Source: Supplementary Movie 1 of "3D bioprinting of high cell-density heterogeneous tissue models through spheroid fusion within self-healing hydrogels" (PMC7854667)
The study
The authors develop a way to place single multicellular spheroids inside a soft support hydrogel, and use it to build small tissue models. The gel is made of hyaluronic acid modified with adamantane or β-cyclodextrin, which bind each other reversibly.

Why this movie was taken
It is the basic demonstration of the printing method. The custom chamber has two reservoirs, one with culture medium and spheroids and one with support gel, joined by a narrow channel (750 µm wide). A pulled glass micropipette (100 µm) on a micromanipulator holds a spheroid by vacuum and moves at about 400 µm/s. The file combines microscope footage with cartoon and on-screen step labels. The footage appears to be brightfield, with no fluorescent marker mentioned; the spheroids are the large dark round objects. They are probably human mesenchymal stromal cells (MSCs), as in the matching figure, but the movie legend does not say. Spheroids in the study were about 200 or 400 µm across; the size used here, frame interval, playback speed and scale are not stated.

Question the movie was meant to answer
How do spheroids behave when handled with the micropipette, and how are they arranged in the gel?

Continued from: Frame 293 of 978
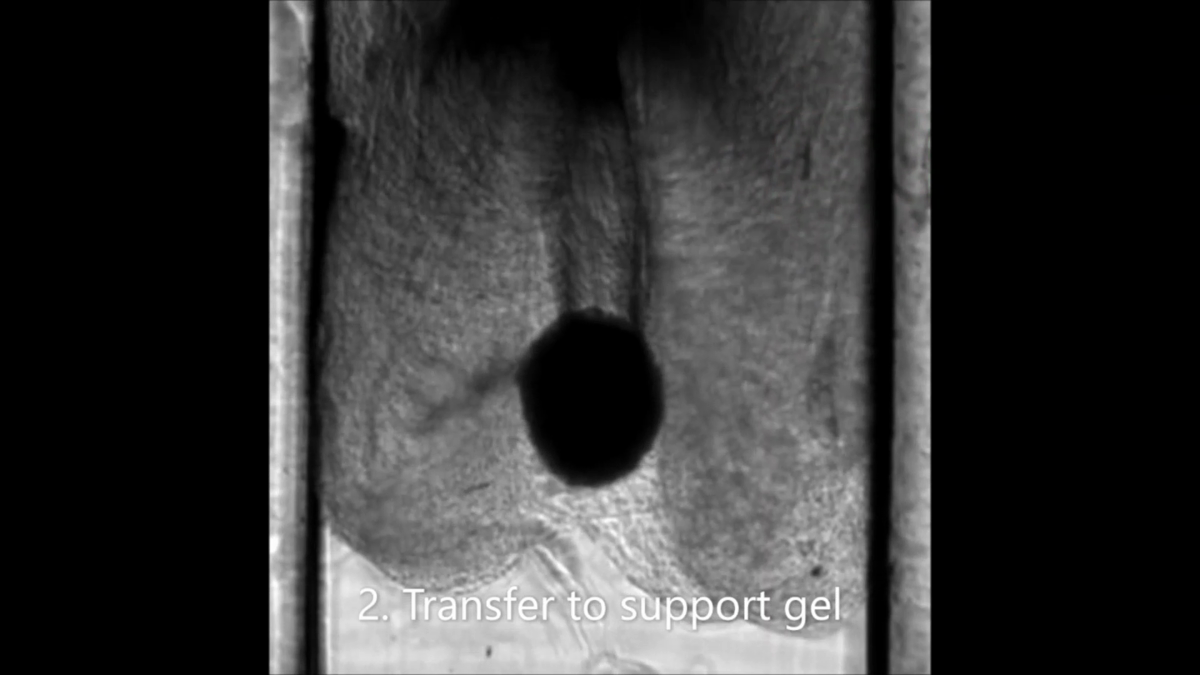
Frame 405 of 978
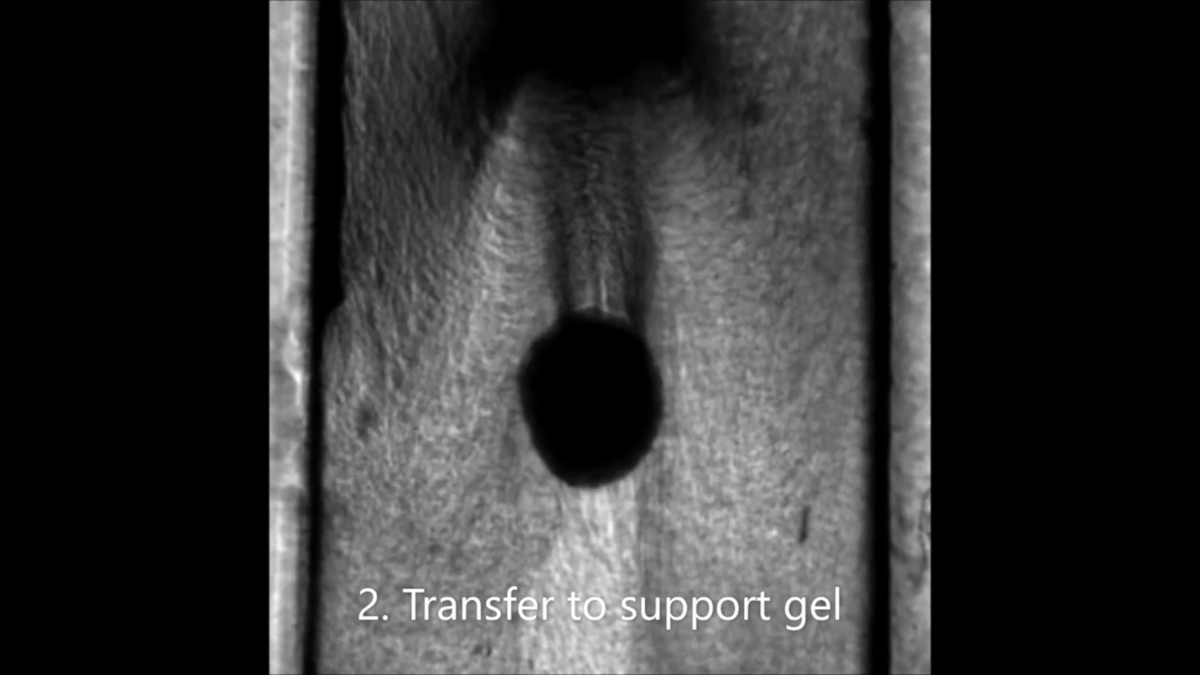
The support gel parts around the spheroid and heals only slowly behind it as the pipette draws the tissue about two of its own lengths deeper, at a nearly steady pace. The notched gel front falls out of view, and an unbroken bright wake reaches back from the spheroid's free end. The wake stays close to open medium in brightness, so it probably holds mostly medium or very dilute gel, with some gel above or below it. At a fixed place in the gel it narrows by only about 5% over some 30 frames. That fits the slow closure of the bead-free track in the same study's labelled-gel movie, and host–guest bonds can re-form only where gel surfaces meet.

Near the gel's edge the wake is almost as wide as the spheroid; deepest in, it forms at little more than half that width, because gel on one flank comes in closer. Streaked texture on that side suggests strained or denser gel, which may rebound faster.

Specks near the wall keep pace with wall marks, which fits yielding confined near the track. Wavy streaks flanking the pipette travel with it, favouring strained gel over fixed unevenness, though the shaft's shadow may contribute. The spheroid keeps its size and side bump, and the dark streak slips away without trailing from it, supporting gel rather than torn cells.

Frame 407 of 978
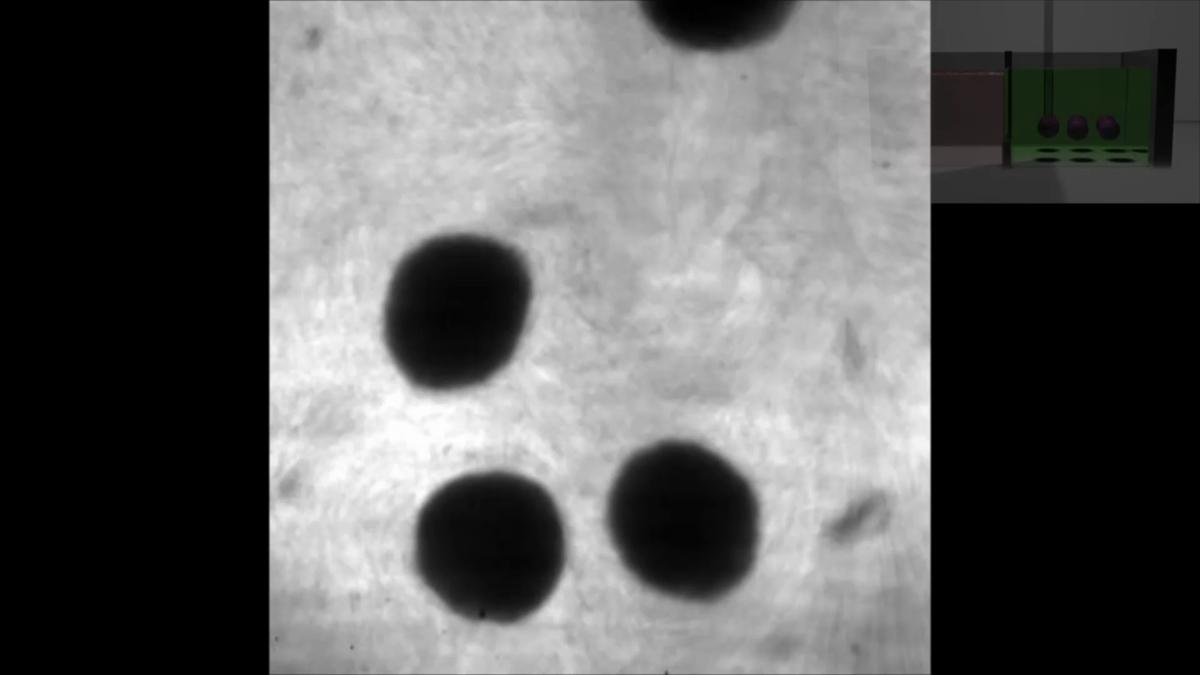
The spheroids now sit as separate tissues in what is probably the support gel: three whole ones and part of a fourth. A cut brings them in already placed, so their travel and release are not shown, and the spheroid just followed cannot be identified among them. No pipette touches the three whole ones; the fourth could be held from outside the view, as the fading-in cartoon suggests for the next deposit.

The gel probably holds each spheroid through re-formed adamantane–β-cyclodextrin bonds, although one still view cannot show that they stay put or are lifted off the floor. No open wake leads to any of them, which fits healing, but the softer focus could hide a faint track. The closest pair are about a third of a diameter apart, so their cells are not yet in visible contact and could not fuse without closing that gap.

These spheroids are rounder than the one on the pipette. Tissue tension may have restored their shape after suction ended, or they may simply be different spheroids.

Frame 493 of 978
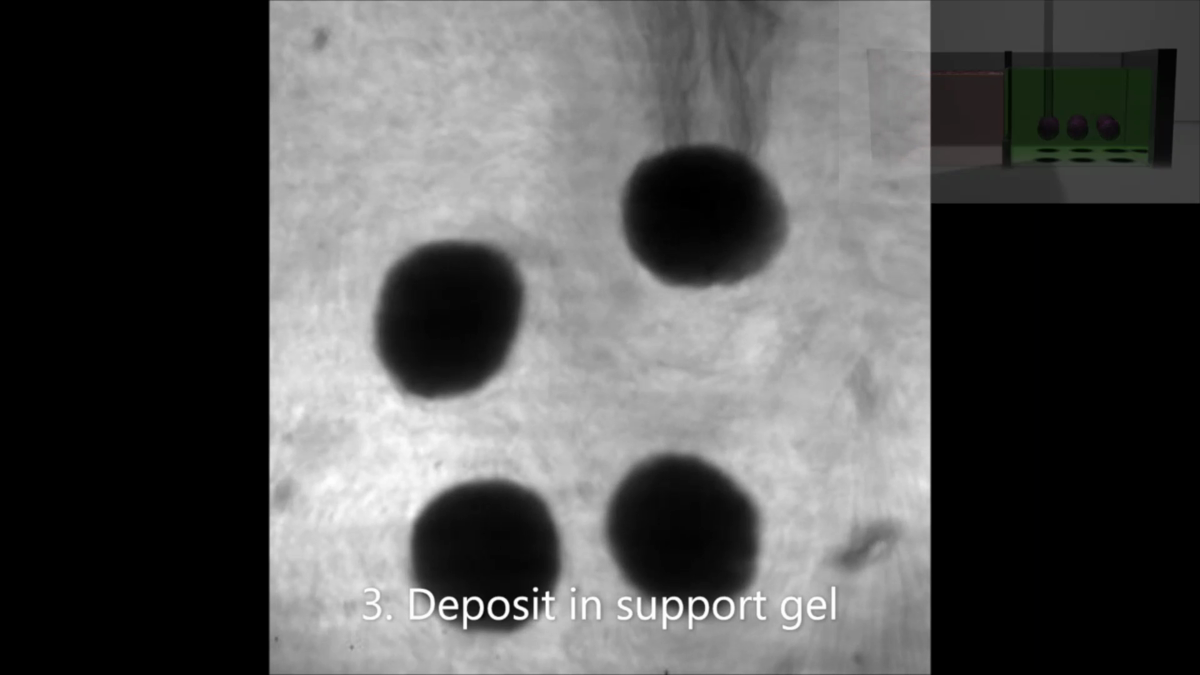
The fourth spheroid is delivered into the gel beside the three already there: it advances about 1.5 of its own widths, speeding up and then slowing. This supports the earlier suspicion that it was held from outside the view. Streaked gel trails behind it, probably around the pipette, which is hard to make out. Release is not yet shown.

The gel transmits this push to all three neighbours, each of which moves by about 7% of its diameter. The spheroid directly ahead goes almost straight forward, while the other two are also pushed sideways, away from the path. Gel marks on the opposite flank move further, by up to a quarter of a spheroid diameter, and outward. A speck behind the advance drifts toward the track. These diverging shifts fit gel being displaced around the tissue and flowing in behind it, rather than a moving view. Displacement is largest near the track, yet it reaches across the whole group; elastic recoil may return the neighbours later.

The moving spheroid is slightly flattened along its path. Because that shape stays constant, it may be intrinsic rather than compression. No cells are visibly lost, and no spheroids touch.

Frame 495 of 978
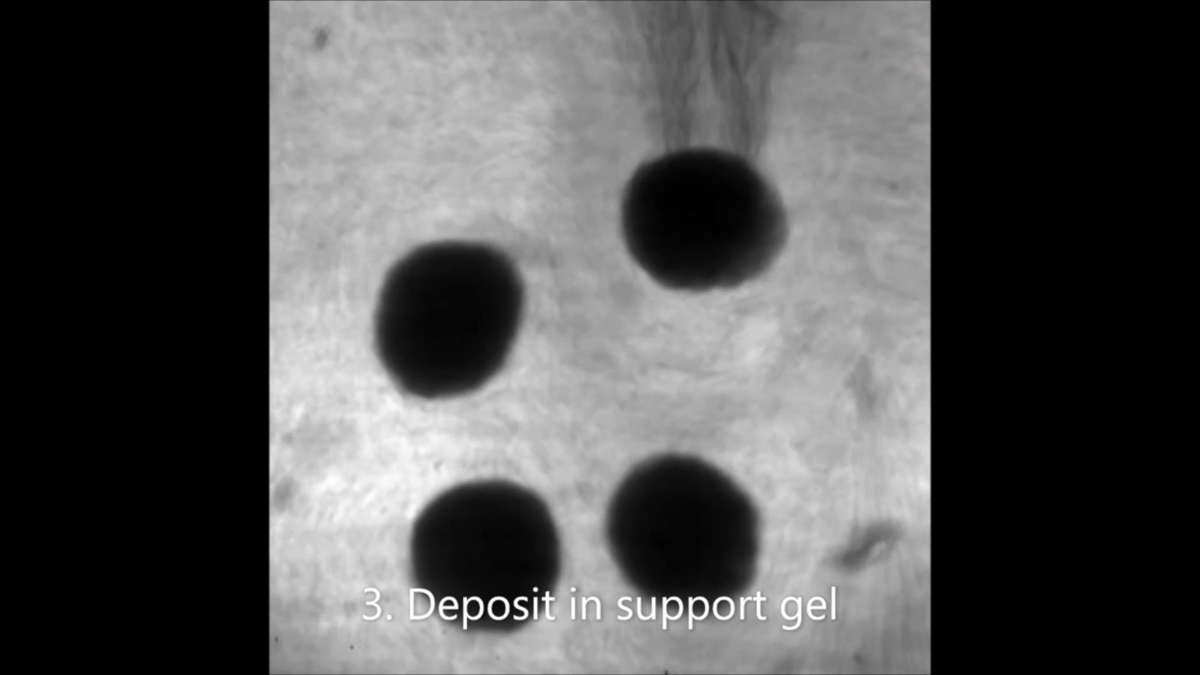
The fourth spheroid is still being carried into the gel, but over these two frames it advances only about 3% of its own length. The streaked gel still reaches its trailing side, so there is no sign yet that the pipette has let go. Its slightly flattened outline stays the same, and no cells trail from it.

The three spheroids already in place do not visibly move. During the longer push the one directly ahead moved about 5% as far as the advancing tissue, so this small advance should shift it by only about 0.1% of its diameter, too little to see. Their stillness therefore says nothing new about how far the gel carries the push, whether they are firmly anchored, or whether the gel recoils. That test comes once the pipette stops and withdraws: re-formed host–guest bonds would have to hold the new spheroid against the retreating glass.

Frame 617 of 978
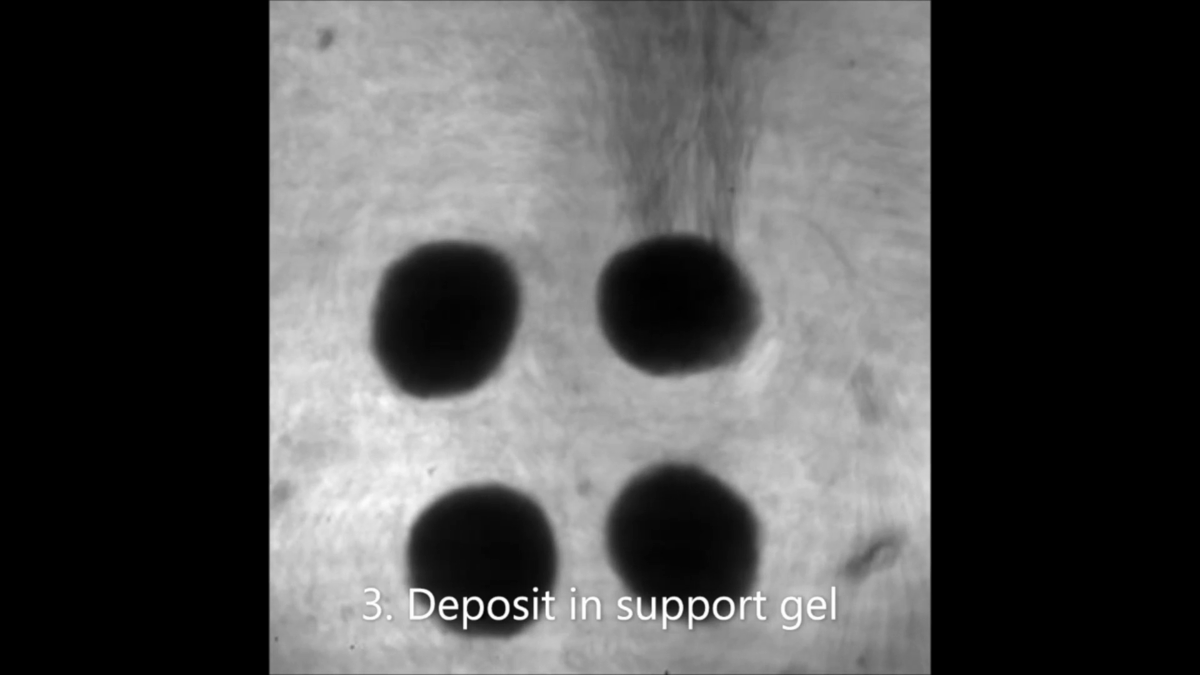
The fourth spheroid is being steered into its place in the gel, where it becomes the fourth corner of a rough square. It advances by just over half its width, slows almost to a stop while the pipette probably steers it sideways toward its neighbour, then moves forward again. Its flattened outline stays constant to within about 2% and no cells trail from it, so the shape is probably intrinsic rather than compression by the gel.

The spheroid ahead shifts by about 7% of this advance, against about 5% during the earlier long push, as expected when strain decays with distance. It does not spring back during the near-stop, although gel on the far flank slides a few percent of a spheroid diameter toward the space the tissue has left. That fits a gel that flows in behind movement, but the pipette still maintains the load, so recoil of the tissues remains untested.

A speck in the streaked wake stays behind as the tissue moves on, suggesting that gel slips past locally. Broader streaks probably surround the wider shaft. The tissues remain separate, and release is not visible.

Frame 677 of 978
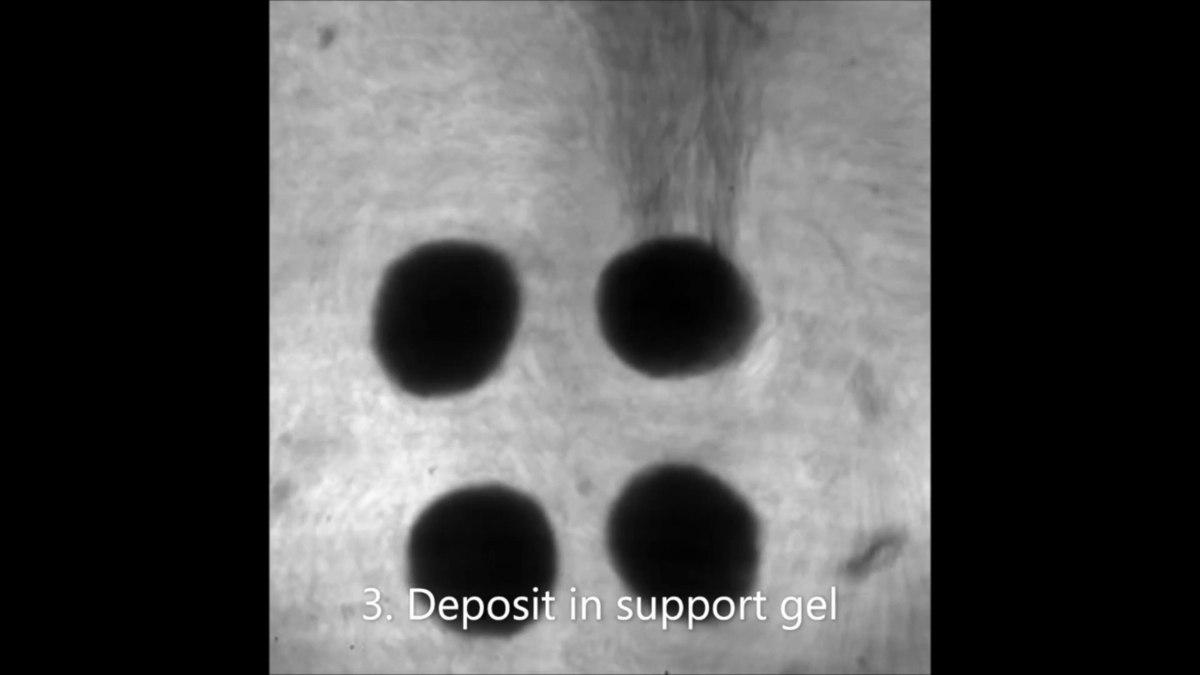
The fourth spheroid has come to rest at its corner of the square. It creeps forward by only 1–2% of its width, then stays put, and its flattened outline and blurred side bulge do not change. The push is therefore essentially over. The three neighbours also hold position to within about a pixel, with no detectable drift back along the path they were pushed.

During such a pause, adamantane–β-cyclodextrin pairs in the strained gel probably keep unbinding and finding new partners, so stored stress could relax without anything visibly moving. The streaked gel still reaches the spheroid's trailing side, however, and the pipette is probably still there. The glass could be holding tissue and gel in place, so this stillness shows neither release nor anchorage by the gel. If suction has already been switched off, the spheroid gives no visible sign of it; withdrawal of the pipette remains the test.

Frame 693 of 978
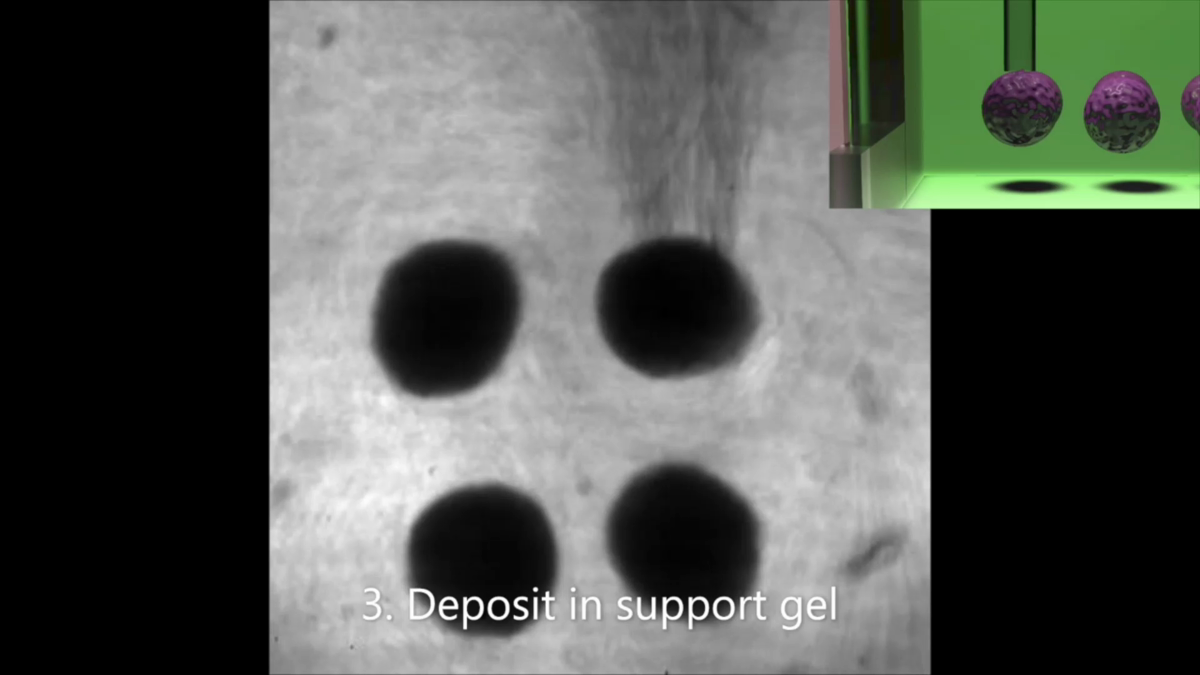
The four spheroids do not visibly change: every outline, the streaked gel behind the fourth spheroid and the larger specks in the gel all stay in place. Only the finest gel texture shimmers slightly, so the gel is being watched live, and a hold this quiet means that neither tissue nor gel is yielding appreciably under the remaining load. So short an interval adds no firm evidence that stress has relaxed or that the gel now anchors the tissue.

The cartoon draws the newest spheroid still on the pipette and its neighbours free of it. That agrees with the streaks still reaching the real spheroid's trailing side, and suggests that release comes next. It also draws the spheroids suspended above the floor, which is the intended role of the gel: reversible host–guest bonds should resist the small buoyant weight of each tissue, so it does not settle as it would in medium. This view along the depth axis cannot confirm that height.

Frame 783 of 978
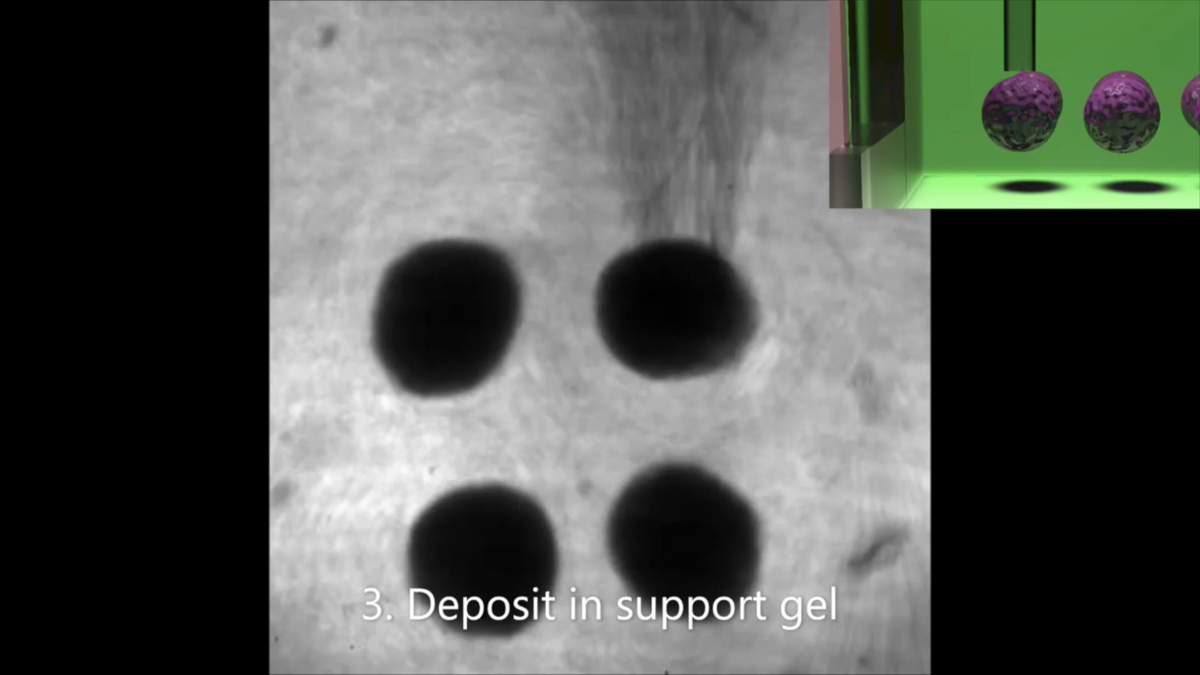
The fourth spheroid stays at its corner of the square, and nothing in the tissue shows whether suction has been released. It creeps forward by about 1% of its width, while its flattened outline and side bulge persist. The spheroid ahead does not follow, and the neighbour beside it and marks in the flank gel slip back by no more than about 1% of a diameter. Such small, opposite movements fit gel slowly rearranging around a tissue that the glass still braces.

The cartoon now draws the spheroid sagging slightly and changing shape beneath the pipette, presumably to depict release. Ending suction would unload the gripped cap of cells, letting actomyosin tension and elastic recoil restore its curvature, but any such change here would be small and hidden at the contact. The streaked gel still reaches that side, so the glass is probably still in place. Whether re-formed host–guest bonds can hold the spheroid as the pipette retreats remains untested.

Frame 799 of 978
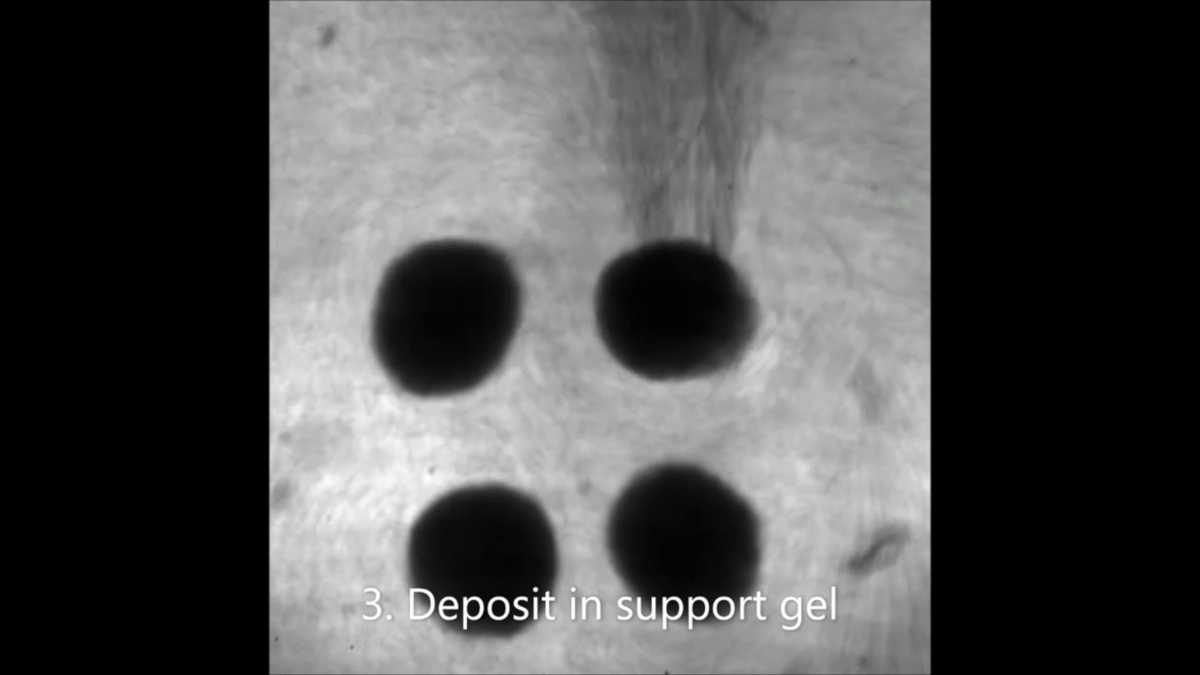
The fourth spheroid begins to ease forward a little faster, by just under 1% of its height, while its three neighbours hold still. Its flattened outline and side bulge persist, and the streaked gel still meets its trailing side, so the pipette is probably still in place and release has not been shown. A slight push by the glass or falling suction could both cause so small an advance. The neighbours show no drift back in this interval, but with the glass likely bracing the tissue this cannot separate relaxed gel from gel still under load.

The cartoon fades out and uncovers gel to the side of the pipette track. That gel is finely granular and continuous, with no open crack and no strong streaks like those around the shaft. This fits intense yielding confined near the track, with weaker deformation beyond it, though brightfield cannot show whether host–guest bonds there ever broke. Withdrawal of the glass remains the test of whether the gel holds the spheroid.

